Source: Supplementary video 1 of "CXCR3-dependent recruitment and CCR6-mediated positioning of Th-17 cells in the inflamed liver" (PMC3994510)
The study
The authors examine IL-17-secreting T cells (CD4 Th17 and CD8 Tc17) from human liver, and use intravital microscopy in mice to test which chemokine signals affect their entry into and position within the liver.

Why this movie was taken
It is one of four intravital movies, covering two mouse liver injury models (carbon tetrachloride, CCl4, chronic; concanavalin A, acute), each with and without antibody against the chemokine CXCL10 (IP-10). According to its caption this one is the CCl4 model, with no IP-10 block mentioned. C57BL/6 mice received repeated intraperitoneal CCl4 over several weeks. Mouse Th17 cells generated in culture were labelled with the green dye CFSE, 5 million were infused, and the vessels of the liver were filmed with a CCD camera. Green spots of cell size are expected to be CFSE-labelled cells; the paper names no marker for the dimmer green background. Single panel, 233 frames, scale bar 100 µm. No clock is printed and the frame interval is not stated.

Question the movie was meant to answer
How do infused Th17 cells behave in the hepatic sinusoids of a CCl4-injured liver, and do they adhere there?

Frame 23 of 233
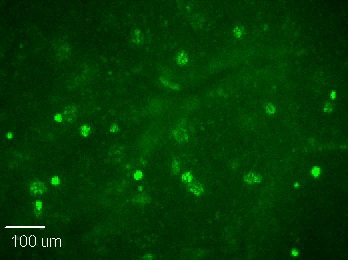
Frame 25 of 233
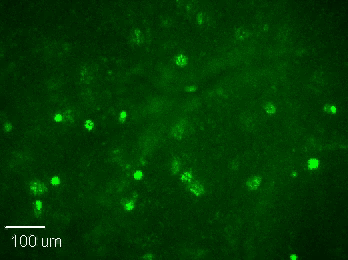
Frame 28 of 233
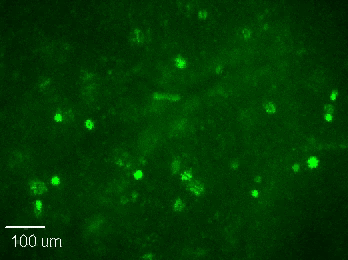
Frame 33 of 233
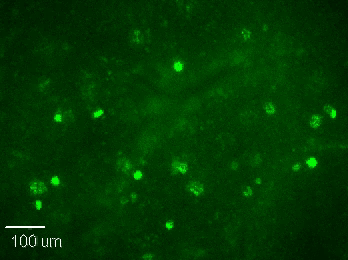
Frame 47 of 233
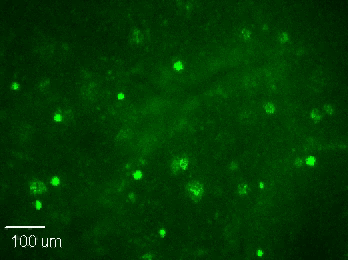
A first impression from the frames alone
Streak length acts as an internal clock and argues that the slow cells are not crawling. In frames 27-28 one released cell is drawn out about 60 µm, and its centre moves only slightly more than that, roughly 70 µm, so its two images nearly abut. If the streak is motion blur, the exposure fills most of the frame interval and few frames were skipped. In other work, T cells crawl at roughly ten µm per minute and sinusoidal flow carries cells at tens to hundreds of µm per second. If the streak is flow, the interval is about a second or less, and a cell averaging 7-8 µm per frame moves at several µm per second, far too fast to crawl. If that cell is crawling, the interval must be tens of seconds, with exposures almost as long and implausibly slow flow. My notes used both readings together, and they probably cannot both hold. Slow rolling, repeated tethering or squeezing by weak flow would fit the slow cells better, and 'prolonged' arrest would then mean minutes at most.

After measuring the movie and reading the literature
Blur and tissue tremor suggest a fast clock
Motion streaks and a regular tremor that may be breathing suggest this liver movie was filmed at several frames a second, in which case the one slowly moving T cell measured goes far too fast to be crawling, although no clock was recorded and a figure caption in the paper points to a slower frame rate.

The question is whether a cell drifting a few micrometres per frame through injured liver crawls or is moved by blood. The decisive test, the recorded frame interval, cannot be run: no metadata was available. One item also speaks against a fast clock. The paper's CCl4 still, captioned 'after 30 min', registers to this movie, and a late-arriving cell places it in frames 210-233. As frame 1 is nearly empty, that implies about 8 s per frame if the caption is literal.

The streak itself is real. The released cell lengthens from 40 to 64 to 78 µm in frames 26-28 while its centre steps 45 and then 70 µm. A second cell does the same in frames 22-27 and shortens when it slows. In both of two hand-checked cells, length follows movement, as blur would. Net of cell width, exposure is about 0.55 of the interval, less than the reader said. The acute-injury movie agrees at 0.56 over 46 pairs. But the main movie's fitted slope is lower (0.34, 9 pairs), mmc3 gives only 4 pairs and mmc5 none, and the pair selection favours agreement.

Blur gives a ratio, not seconds. The tissue also shifts by about half a micrometre in a wandering rhythm at 0.44 cycles per frame, with both image halves in agreement. Two of three other movies show a clear rhythm at other frequencies; the third sits at the sampling limit and is ambiguous. The animals breathed spontaneously, so breathing is a likely but untested cause. At 60-200 breaths a minute, unaliased, a frame lasts 0.44-0.13 s.

Then the fastest measured step of the streaking cell is about 160-540 µm/s, overlapping red-cell flow reported in rat sinusoids. The one slow cell, 8.35 µm per frame in uneven steps, moves at about 19-64 µm/s. Crawling at about 10 µm/min would need about 50 s per frame. Even at 8 s it would move about 60 µm/min, so crawling is unlikely on either clock. Rolling, tethering and squeezing cannot be told apart; liver rolling is said to be weak.

Sampled joins from frame 66 on show no cut as large as deliberate ones; the filling phase could not be tested.

The paper reports no interval or speed. The nearest assay opened, in mouse kidney, used one-minute recordings with the same 30 s rule, which would fit but proves nothing. If the short interval holds, arrest is seen here for at most about 1.7 minutes. What remains is a caution about timing in one movie and one slow cell, not a new behaviour of Th17 cells.

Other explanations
1. About 8 s per frame. For: the Fig. 4C CCl4 still, captioned 'after 30 min', maps to frames 210-233 of this movie, whose frame 1 is nearly empty. Against: streaking cells would move only about 9 µm/s with ~4.5 s exposures; if the rhythm is breathing, about 13 breaths per frame would have to be regular to about 0.1% to stay this narrow, and blur would average them out. About 15%.
2. Tens of seconds per frame, slow cell crawling. Same objections, stronger. About 3%.
3. Long interval with a brief exposure. For: mmc5 has long isolated streaks and 0 chains. Against: cells A and B chain over 3-6 consecutive frames, and mmc4 gives 46 pairs. About 4%.
4. Truly stretched cells. For: brightness does not separate this from blur. Against: length follows displacement and shrinks on slowing in both hand-checked cells. About 5%.
5. Joined clips. Against: at 5 assumed sevenths (frames 66-198) no step exceeds 745 changed pixels, versus 1518 and 1409 for deliberate cuts; frames before 40 cannot be tested and other join positions were not listed. About 7%.
6. Rhythm is a camera, stage or compression artefact. Against: it differs between movies and wanders; halves agree. For: three movies peak at 0.42-0.50, near the sampling limit. About 12%.
Rivals overlap; these do not sum to one.

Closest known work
Nearest: PMC3686749 (passages opened): CFSE-labelled stem cells in mouse kidney, same >=30 s adhesion rule and Slidebook, 1-minute recordings every 5 min, cell speeds in µm/s. Same kind of assay; different organ and cells. If that scheme held here, 233 frames in 60 s is 0.26 s per frame and the rhythm about 103/min: a consistency, not proof.
PMC3994510 (source, passages opened): same movie, adhesion counts only.
PMC1550823 (passages opened): rat sinusoidal red-cell velocity 0.39 mm/s in controls, 0.25 late in sepsis; other species and cell.
PMC7527534 (review, passages opened): effector T cells dock, then crawl in sinusoids; no numeric speed in the passages.
PMC4460118 (passages opened): T-cell rolling greatly attenuated in liver, narrow lumen and slow flow; favours braking or squeezing over rolling.
PMC5958313 (opened): no usable speed returned.
Left as new: only the timing estimate for this movie, one slow-moving cell, and the mismatch with the '30 min' caption.

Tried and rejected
Metadata: none available. Loose chaining made false links between fixed dim bodies (frames 20-23); its median 0.50 is not used. Main-movie regression slope 0.34 is below the 0.55 ratio and speaks for a shorter exposure or for contamination by short non-streak pairs (e.g. frames 104, 145); I did not resolve which. Brightness conservation was dropped as a test: blur and stretching both conserve it, and it held only in part. First registration failed, redone in a check. My guess that the still came from about frame 128, showing the slow cell, was wrong. A check stopped before printing cell counts and the interval table; interval arithmetic was done by hand. No tool calls were left at revision, so no test was added.

